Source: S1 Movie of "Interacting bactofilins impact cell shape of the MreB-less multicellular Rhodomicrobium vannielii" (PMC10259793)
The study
The authors set up genetic tools for R. vannielii, a photosynthetic alphaproteobacterium that lacks the cytoskeletal protein MreB and has cell bodies with thin extensions called hyphae. They delete or fluorescently tag its three bactofilin genes (another type of cytoskeletal protein) and examine cell shape, protein position and cell wall synthesis.

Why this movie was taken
It is the live reference for normal, unmodified growth. Wild-type cells (strain DSM166) from an exponentially growing culture lie on a 1% agarose pad and are filmed by differential interference contrast (DIC), with bright-field light kept on at a low level to aid photosynthetic growth. There is no fluorescent marker; the grey relief is optical contrast only. Single panel with black bars at both sides. One image every 10 min, stated as 14 h in total (the file has 78 frames, which would be nearer 13 h). No clock or scale bar is visible in the frames checked.

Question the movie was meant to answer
How do wild-type cells grow and multiply over several hours, and where on the cells does new growth appear?

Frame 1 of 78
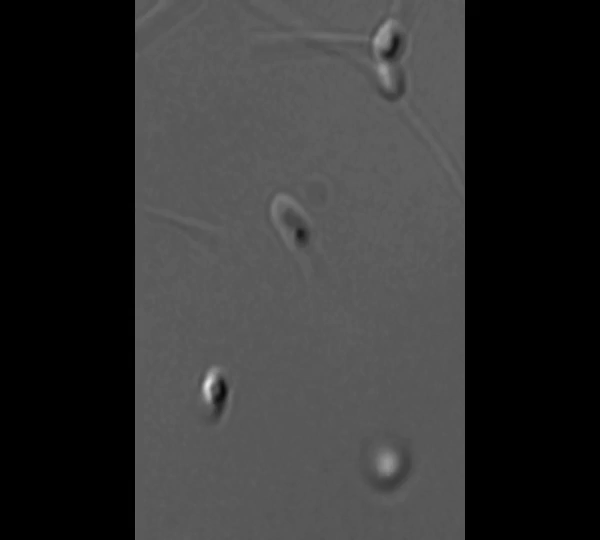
Rhodomicrobium vannielii splits its body into two parts: ovoid cell bodies, which in this phototroph hold the photosynthetic membranes, and hyphae, thin tubes of cell envelope continuous with the cell body. In earlier work on this species, a mother cell extends a hypha from its pole, the tip swells into a bud, and the bud matures into a new cell body that can stay attached or be released as a motile swarmer. Most rod-shaped bacteria use MreB to spread wall synthesis along their sides. This species lacks MreB, so wall growth must be confined to chosen sites by other means, and bactofilins are candidates. This unmodified strain sets the baseline for where and how fast new envelope appears.

At the start, the cells are at different stages. Two abutting cell bodies already carry several long hyphae, so they have been growing for some time. The isolated central cell tapers at one pole into a faint extension, probably a young hypha. A compact ovoid cell near it shows no clear hypha and may be a recently released daughter. The blurred round body lies out of focus, so its stage cannot be read. A single frame cannot show which of these cells are growing.

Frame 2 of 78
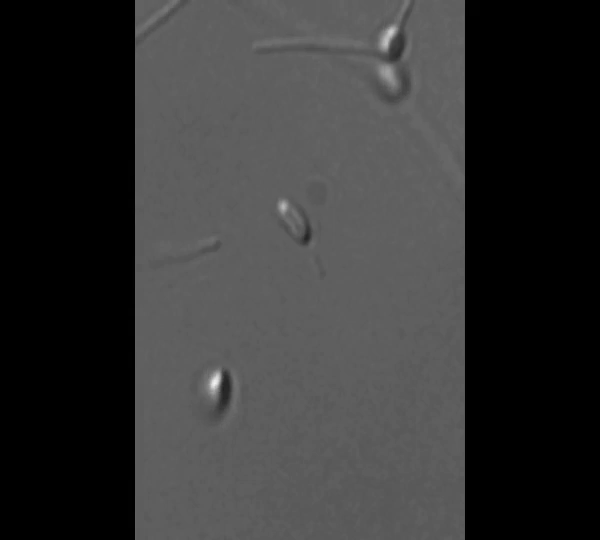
The cells' body plan is unchanged after about 10 minutes, and no growth can be claimed yet, because the focal plane shifted between the frames and altered the apparent size of every cell. The central cell's apparent slimming is therefore not real shrinkage. The sharper view supports the earlier reading that this cell carries a hypha: a short, thin thread continues from its tapered pole and stops at a distinct end. The paired cells' side hypha now shows a blunt, unswollen tip, so no bud is evident there. In earlier work, that tip is where a bud would form.

The out-of-focus round body has disappeared. It was probably a cell not yet fixed to the agarose that drifted or swam away; a motile swarmer is possible, but no flagella or swimming can be seen. The hypha entering from the side lies at a different angle, which means its shaft was displaced rather than grew, so it is probably not yet firmly held. The compact ovoid cell still shows no clear hypha.

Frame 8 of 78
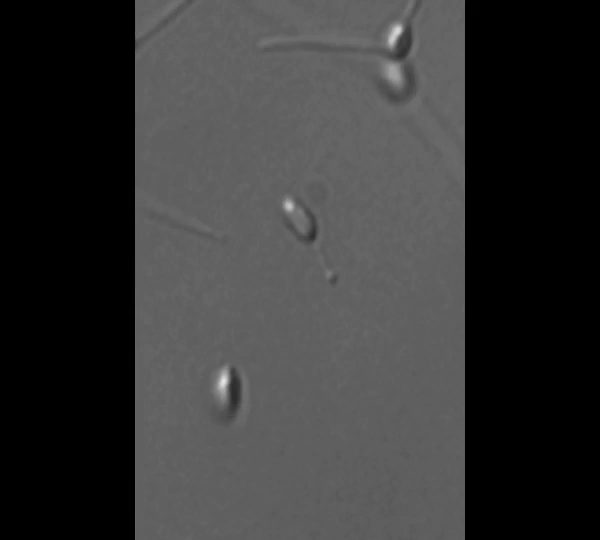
The central cell has probably begun to bud. Over about an hour, the end of its thin hypha changes from a plain tip to a small, distinct knob. The knob first shows about 40 minutes into this interval and persists through later focus changes, so defocus alone is an unlikely cause. The hypha lengthens only slightly, and the mother cell body shows no growth that can be separated from the focus changes. New envelope is therefore appearing at the far end of the hypha. Probably the wall-building machinery there has switched from extending a narrow tube to widening it in all directions, with the mother supplying material through the hypha. DIC shows neither the enzymes nor this transport.

The paired cells' side hypha still ends without a bud, and the compact cell still has no clear hypha, so the cells are not in step. The hypha entering from the side swung back to about its first angle within 10 minutes and stayed there, so its displacement was brief and says nothing about growth.

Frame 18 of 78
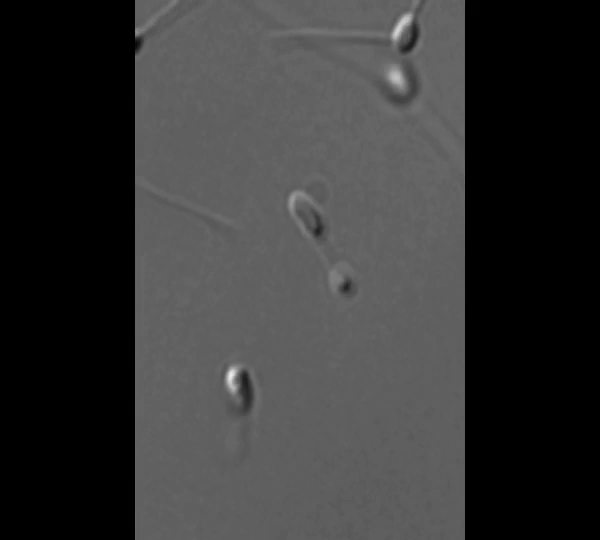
The central cell is now clearly budding, which confirms the earlier tentative reading. Over about 100 minutes the knob swells steadily into a rounded, slightly ovoid body. Defocus exaggerates its outline late on, but it also enlarges across the better-focused moments, reaching about half its mother's length. The hypha between mother and bud gains no clear length, and the mother shows no growth separable from focus changes. Net expansion is therefore concentrated in the bud, probably through local wall synthesis fed by material passing along the hypha.

The compact cell has probably started its own hypha. A very faint extension from one pole is detectable within 20 to 40 minutes, becomes evident by about 70, and is broader and longer by the end, though it lies out of focus, so its growth rate is uncertain. This fits a young daughter maturing into a mother, with growth starting at a pole. The paired cells' side hypha still shows no bud. A dark body appearing on a hypha at the field's edge could be a bud or a cell drifting into view.

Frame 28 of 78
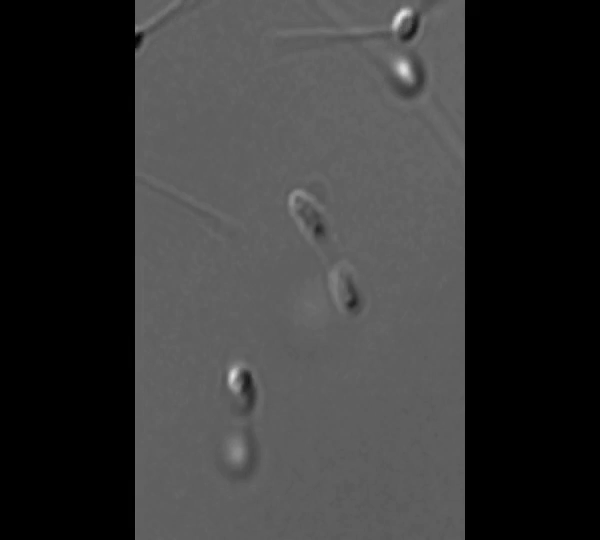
The central cell's bud is maturing into a cell body of its own. Over about 100 minutes it changes from a small, nearly round body into an ovoid nearly as long as its mother, gaining much more length than width. Its hypha-side pole and the hypha's length stay almost fixed while its far pole moves outward. The bud has therefore probably passed from swelling in all directions to elongating, though DIC cannot show whether wall is inserted at its far pole or along its sides. The mother still shows no clear growth, and bud and mother remain joined.

The compact cell is now budding too. The end of its short polar hypha becomes a rounded body that grows more distinct throughout the interval; defocus prevents measuring it, but its steady appearance supports real growth. A second cell thus repeats the hypha-then-bud sequence.

The paired cells' side hypha remains unbudded; the pair shifts while the central cell stays put, perhaps pushed or pulled through its other hyphae.

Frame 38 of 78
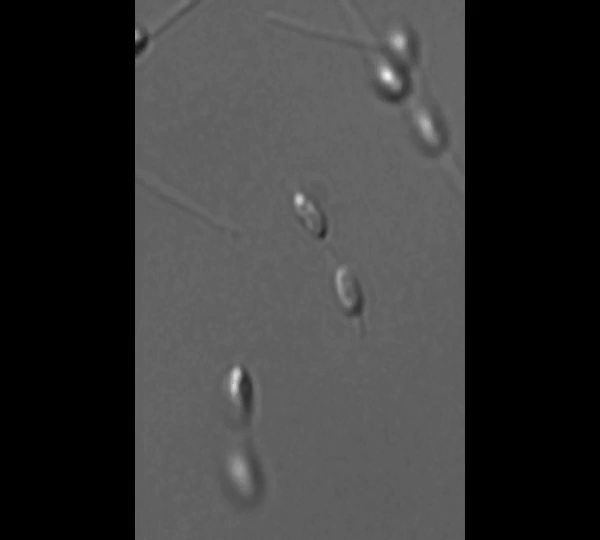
The central cell's daughter has begun acting as a mother: it pushes out a hypha of its own while still joined to its parent. After about 80 minutes a small stub appears at the daughter's pole opposite the connecting hypha, and 20 minutes later it is a distinct thin thread, roughly a third of a cell length. The daughter's body has levelled off at about its mother's length meanwhile, so growth has probably shifted from enlarging the body to making a narrow tube at one pole. What marks that pole cannot be seen in DIC. Because the two stay connected, budding is building a chain here rather than releasing a swarmer. The mother's own free pole carries a very faint point at the end, perhaps the start of a second hypha.

The compact cell's bud goes from round to ovoid as its far pole moves outward, repeating the central bud's course, though defocus limits measurement.

Beside the paired cells, another cell body appears along a hypha within 20 minutes. That is much faster than the central bud swelled, so it probably moved into view as the pair shifted. Their side hypha remains unbudded.

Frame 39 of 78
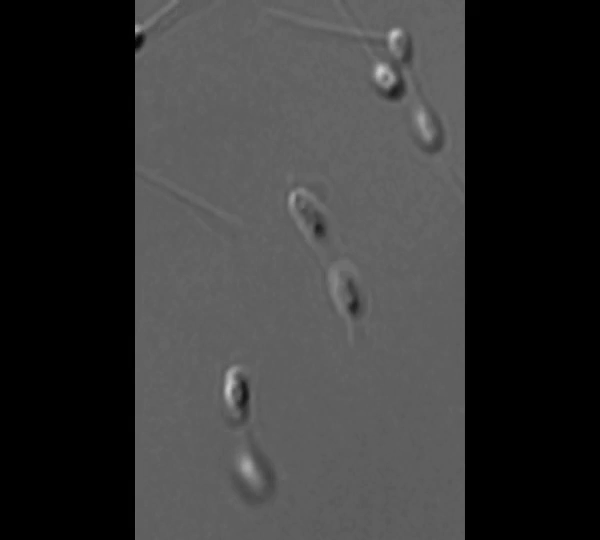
The central mother is probably starting a second hypha: a small stub now stands on its free pole, opposite the hypha that leads to its daughter. It was only a faint point before, and the focal plane has shifted, so how far it grew in these 10 minutes is uncertain. The same focus shift changes the apparent size of every cell, and the central daughter's apparent widening is therefore not real growth. The daughter's young hypha reaches slightly farther, which fits continued extension of a narrow tube, but the gain is too small to separate from focus. Its end is still a plain tip with no bud.

The new focus also clarifies how cells are linked. A thin hypha runs from one of the paired cells to the neighbouring cell body, whose opposite pole continues into another hypha. This group is therefore probably a chain too, with one cell body bearing hyphae at both poles, as the central daughter does. The side hypha from the pair remains unbudded.

The compact cell's bud stays joined by a short hypha now seen more clearly, and it has swung slightly to one side, probably pivoting on that flexible link rather than growing.

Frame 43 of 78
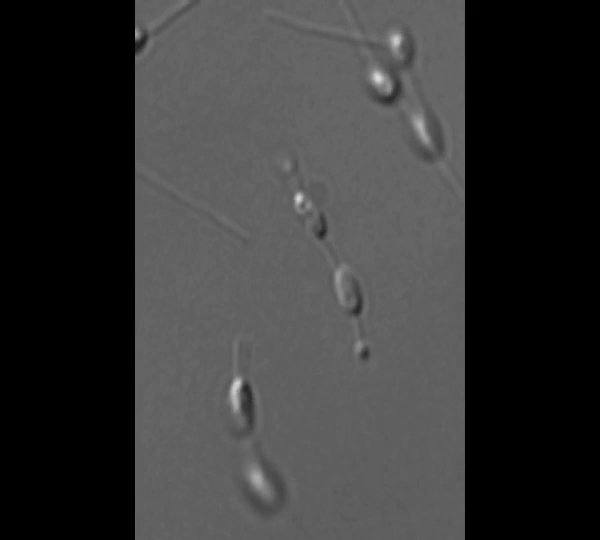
All three cell bodies I can follow now carry new outgrowths. The daughter's hypha ends in a small knob after about 20 minutes, which becomes a distinct bud by 40. Its hypha barely lengthens once the knob appears, so growth has again probably switched from extending a tube to swelling its end, only about 50 minutes after the first stub appeared.

The central mother is confirmed in a second round, at the pole opposite its first hypha: the earlier stub lengthens into a short thread, and its end becomes a small, fainter swelling by 40 minutes. The chain therefore grows at both ends at nearly the same time, perhaps because mother and daughter begin new cycles together once the first bud matures.

The compact cell likewise extends a new hypha from its free pole, reaching over half a body length; the parallel lines are probably one tube's two edges. Its body gains no clear length, so net growth remains polar. DIC cannot show whether these tubes take in new wall at the tip or at the base: in the related budding bacterium Hyphomonas, the stalk grows from its base and only the bud swells at the end (PMC10945521). The paired cells' side hypha is still unbudded.

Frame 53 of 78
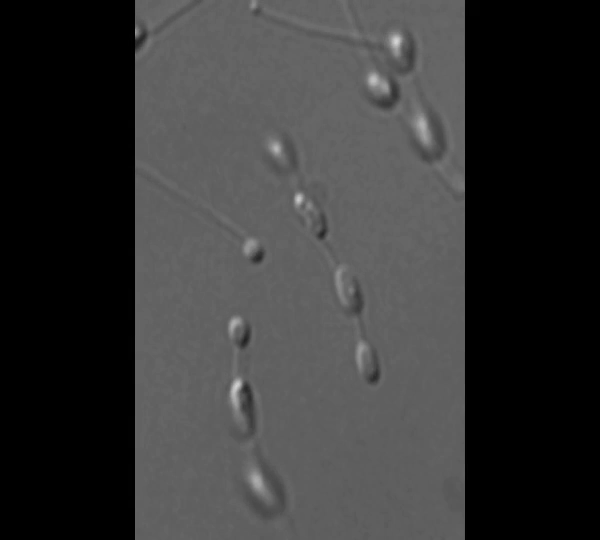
Two long hyphae that had looked nearly idle now begin to bud. The hypha entering from the side had advanced only slightly in the first 7 hours, yet its tip forms a small knob within 20 to 30 minutes, which grows into a rounded bud by 100 minutes. The paired cells' side hypha, with no clear lengthening or bud in those hours, shows a tiny knob at its tip at the end. Budding can therefore begin on long as well as short hyphae, and long after a tube has been built, so a fixed hyphal length is unlikely to be the trigger. In other work, a parent that has released a swarmer can bud again at the tip of the same hypha (PMC10720471); whether these hyphae had done so cannot be known.

The compact cell's new hypha also buds at its tip, and this bud is already slightly ovoid. Its first daughter probably has a hypha of its own: a thin line leaves that body's outer pole from early in the interval. The central daughter's bud elongates from a knob to an ovoid, its far pole moving outward while its hypha-side pole stays nearly fixed. The mother's second bud swells too, though defocus exaggerates it. The central chain now has four joined bodies, two still maturing. The older bodies show no clear enlargement, so they are probably channelling resources through their hyphae into these distal growth sites.

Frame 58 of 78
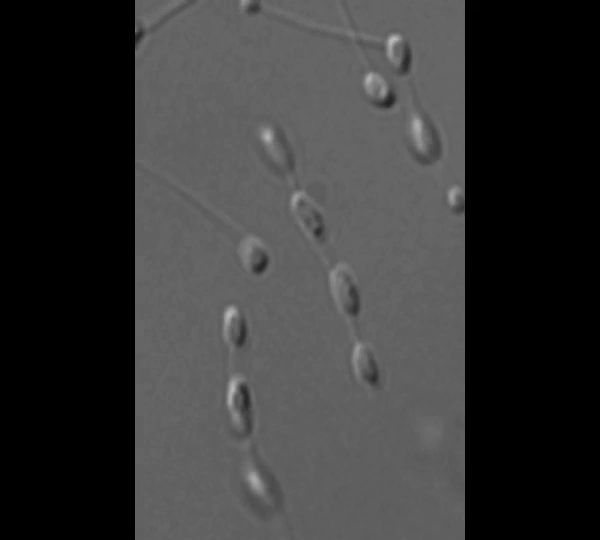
Growth remains confined to the young buds, while their mothers keep roughly constant size. The compact cell's bud has elongated over these 50 minutes: its far pole moves outward while its hypha-side pole stays nearly fixed, as in the central cell's first bud. The central mother's second bud also lengthens, though defocus blurs its outline. The bud on the long incoming hypha enlarges from nearly round toward ovoid, and the knob on the paired cells' side hypha is now clearly bigger, supporting the tentative call that it is a bud.

At the field's edge, the hypha from the third body of the paired cells' chain now carries a bud at its end. It swells step by step from a barely thickened tip, so it almost certainly grew there, even though the group also shifted slightly.

The central daughter's bud gains little length and may be starting a hypha at its free pole, but the stub is too faint to be sure. The central mother has often looked two-part in some focal planes since early in the movie; its outline is whole again at this focus, so that look is optical and not a division.

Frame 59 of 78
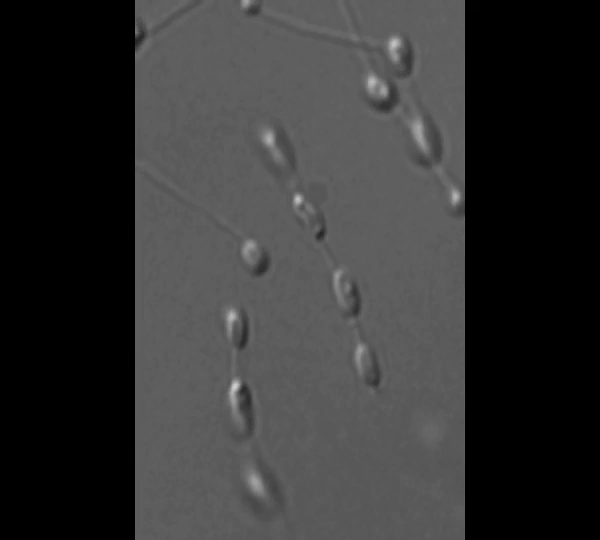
Net growth cannot be resolved over these 10 minutes, because another focus shift changes the apparent size of every cell; the central mother's slimmer, patchier outline is therefore not shrinkage or division. Bud growth on this scale, needing an hour or more to show clearly, probably continues beneath that uncertainty.

The sharper view of the hyphae instead strengthens the lineage reading. The third body of the paired cells' chain is joined to the bud at the field's edge by a distinct thin hypha. The compact cell and its newer bud are likewise still joined, as are the central mother, daughter and daughter's bud. Maturing buds therefore remain in envelope continuity with their parents, though DIC cannot show whether the tubes are open to cytoplasm.

The faint point at the free pole of the central daughter's bud persists, making a new hypha more likely, but it has not clearly lengthened. A tiny spur also shows on the side of the connecting hypha, just beyond the daughter's own pole. It could be the start of a branch, but the change of focus leaves this open.

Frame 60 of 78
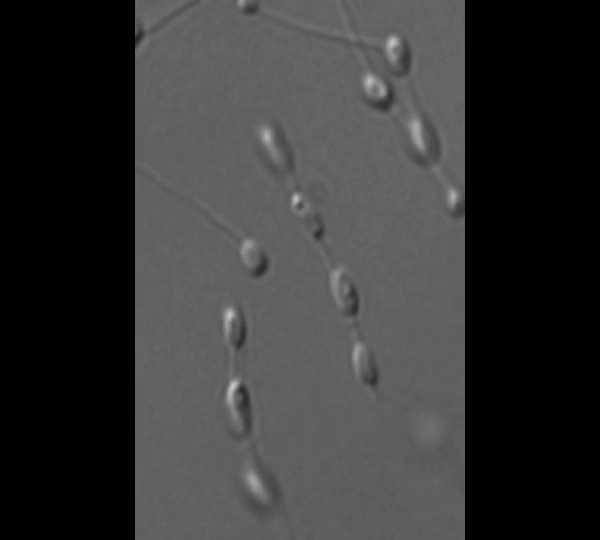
The central daughter's bud is now extending its own hypha, so the faint stub noted earlier was real: within 10 minutes it becomes a thin, tapered thread from the free pole, roughly a third of the body's length. The bud itself does not visibly enlarge, and its outline keeps much the same focus, so defocus is unlikely to explain the gain. As in its parent, growth has probably shifted from enlarging the body to making a narrow tube at the pole opposite the connecting hypha, extending the chain by a third generation without separation. The tiny spur just beyond the daughter's pole also persists, which makes a side branch more likely.

This bud went from first knob to hypha in about 3 hours, against about 5 hours for the first bud. The cells may have sped up after settling on the pad, though two cases cannot establish that.

The central mother again looks patchy and two-part, but that appearance has reversed before with focus, so it is not evidence of division. The other buds show no measurable growth.

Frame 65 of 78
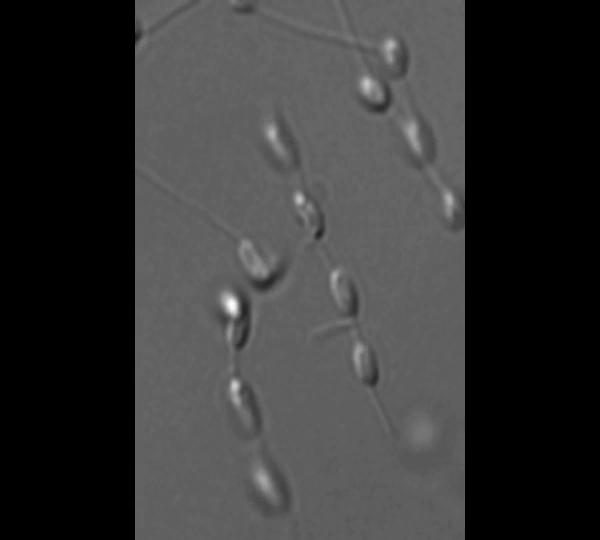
The central daughter is now branching: the spur on the hypha that already links it to its own bud grows out as a new thread. It is a distinct side branch within 10 to 20 minutes and then lengthens steadily to about three quarters of a body length. Tube growth can therefore start on the side of an existing hypha as well as at a free pole, probably by assembling new wall machinery there. In earlier work on this species, a plug is made in the hypha leading to a mature offspring, and the parent can then form more offspring by branching from its most recent hypha (PMC10720471); no plug is visible here. A fainter thread near the mother-daughter hypha may be a second branch.

Meanwhile the daughter's bud extends its polar hypha to about a body length, still without a bud. The mother's second bud gains a faint point at its own free pole, perhaps another young hypha.

Bodies appear abruptly beside the incoming hypha's bud and on the compact cell's chain. Each arrives within 10 minutes, far too fast for budding, so they are probably loose cells, perhaps swarmers.

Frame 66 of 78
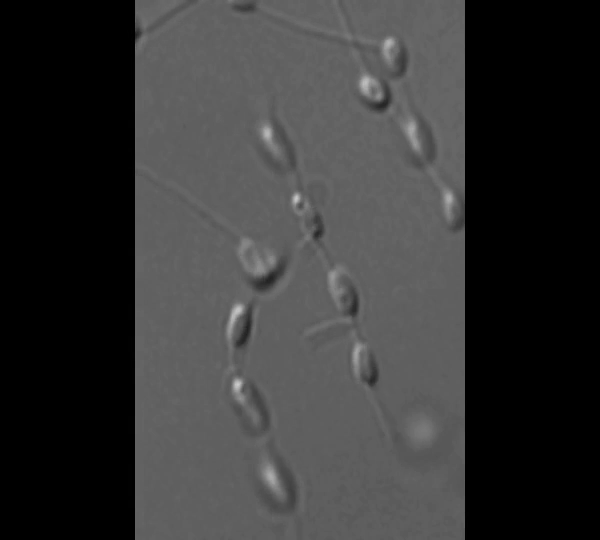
The central mother's second bud is now making its own hypha: the faint point at its free pole has become a thin thread within these 10 minutes. This bud thus repeats the first daughter's step to motherhood while still attached. The daughter's side branch reaches slightly farther, consistent with continued tube growth, and has no bud yet. The thread near the mother-daughter hypha is now clearer and appears to meet it just beyond the mother's pole, making a second branch more likely, although a hypha crossing from another cell is not excluded. The daughter's bud's polar hypha shows no clear gain.

The compact cell's chain has lost the loose body that appeared at its end, which supports reading that body as a separate cell and not a bud. It vanishes within 10 minutes and exposes a single intact ovoid cell, still linked to its neighbour by a hypha. A swarmer could have left this way, but neither swimming nor flagella are visible. The chain's other bodies shift sideways without clearly enlarging, probably pivoting on their flexible hyphae, and a small spur shows on the linking hypha beside the compact cell's pole. The body beside the incoming hypha's bud remains, so it may be lodged there. The mother looks more two-part, but focus has caused this before, so it is not evidence of division.

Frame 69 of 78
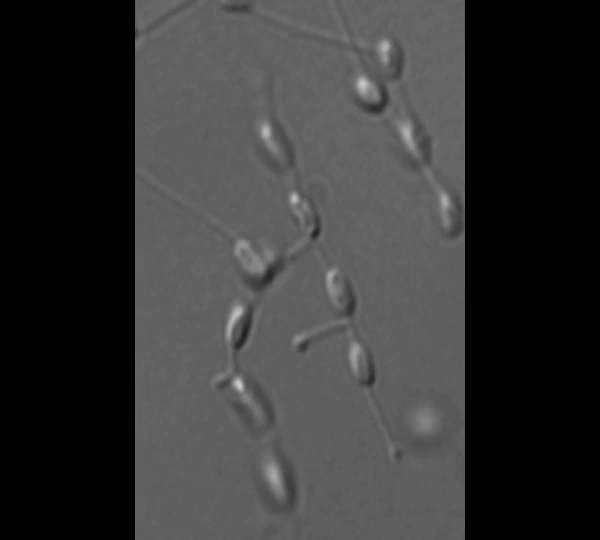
Hyphae of the central chain are switching from tube growth to budding almost together. Over 30 minutes the daughter's side branch gains a rounded knob at its tip, and the polar hypha of the daughter's own bud ends in a smaller one, while both tubes lengthen only slightly. Sharper focus helps reveal the knobs, but both develop stepwise. A branch can therefore bud like a polar hypha, letting the daughter probably start a second offspring while its first, still attached, starts one too. The mother's second bud also extends its hypha, which ends in a faint swelling, though it lies out of focus.

The compact cell's chain is now clearly branching as well. The spur on the hypha linking two of its bodies, beside the compact cell's pole, grows into a distinct stub, so branching is not peculiar to one cell.

The thread meeting the mother-daughter hypha is thicker and clearer, but it now runs into the dark edge of the loose cell beside the incoming hypha's bud, so its end cannot be read; a branch, a crossing hypha or both remain possible. The mother's two-part look has eased again, further evidence against division.

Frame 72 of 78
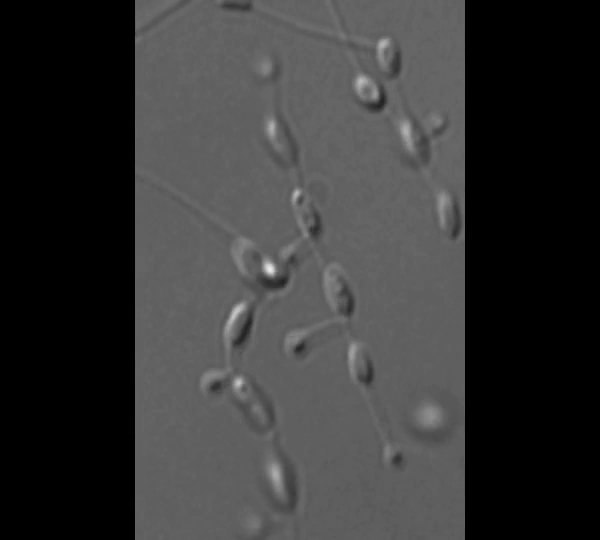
Branch tips across the field are swelling into buds, so one connected chain is now producing several offspring at once, each from a different parent or growth site. The knobs on the daughter's side branch and on its bud's polar hypha enlarge stepwise over 30 minutes; the last focus shift exaggerates their size, but growth was already visible before it. The compact chain's stub changes from a plain side projection to a rounded bud while its tube stays very short, further evidence that budding does not require a fixed hyphal length.

The thread near the mother's pole now ends in its own swelling, short of the incoming hypha's bud. It is therefore very probably a second branch, and the mother has probably reopened growth beside its attached daughter.

Beside a body in the paired cells' chain, a thin curved thread appears within 10 minutes and ends in a small round swelling by 30, probably another budding branch, though its base is hidden. The mother's second bud also has a clearer swelling at its hypha's end, but it is too defocused to measure. At the field's edge, a defocused swelling grows beside the hypha of the compact cell's first daughter and may be one more branch bud. Older bodies show no resolvable enlargement.

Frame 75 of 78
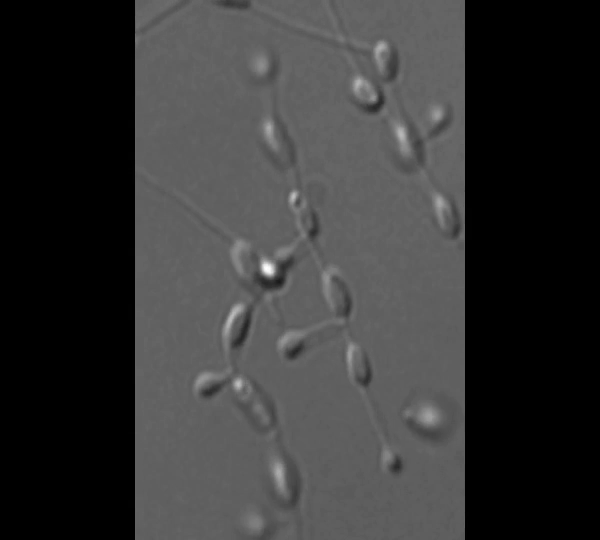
Branch buds are passing from round swelling to elongation, and a further hypha has started. Over 30 minutes the compact chain's side bud becomes pear-shaped and the bud on the daughter's side branch lengthens, both with the outer end moving away from the tube. The bud beside the paired cells' chain also enlarges as its supporting tube comes into view, strengthening the reading that it is a budding branch. Branch buds thus seem to follow the polar buds' course, probably using the same local wall-building program.

Near the incoming hypha's bud, a faint stub lengthens stepwise into a thin thread. Its base is hidden, so it could belong to that bud, to the loose cell lodged there, or to the adjoining hypha. If the loose cell made it, a newly arrived cell has begun maturing into a mother.

The isolated defocused body gains a small point on one side, possibly a young hypha, though tilting could also expose it. Older bodies still show no resolvable growth.

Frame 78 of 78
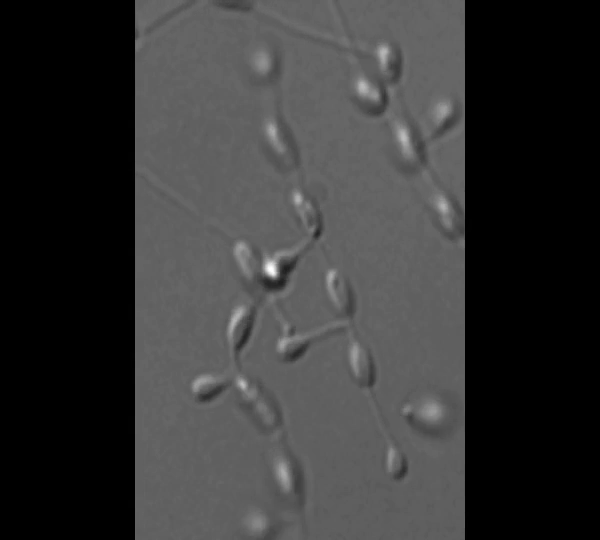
The newest thread has probably passed from tube growth to budding. It lengthens until it reaches the side-branch bud of the central daughter, and within 20 minutes its tip carries a small knob that is clearer at 30. The knob touches that bud, but the contact gives no evidence of fusion, and the thread's parent is still hidden.

The bud on the polar hypha of the daughter's own bud goes from a small knob to an ovoid, its outer end moving away from the tube. The bud beside the paired cells' chain enlarges, and the compact chain's side bud lengthens slightly. The isolated defocused body keeps its small point, making a young hypha more likely than tilting.

Over about 13 hours, these wild-type cells multiply by putting out hyphae at free poles and on hyphal sides near older bodies, then swelling their tips into buds that elongate, while mothers stay nearly constant in size. The first mother's length varies by only about 10% either way, with no trend. Growth without MreB is thus strongly localised here, though DIC cannot show what positions the wall machinery or whether a lengthening tube is built at its tip or its base.

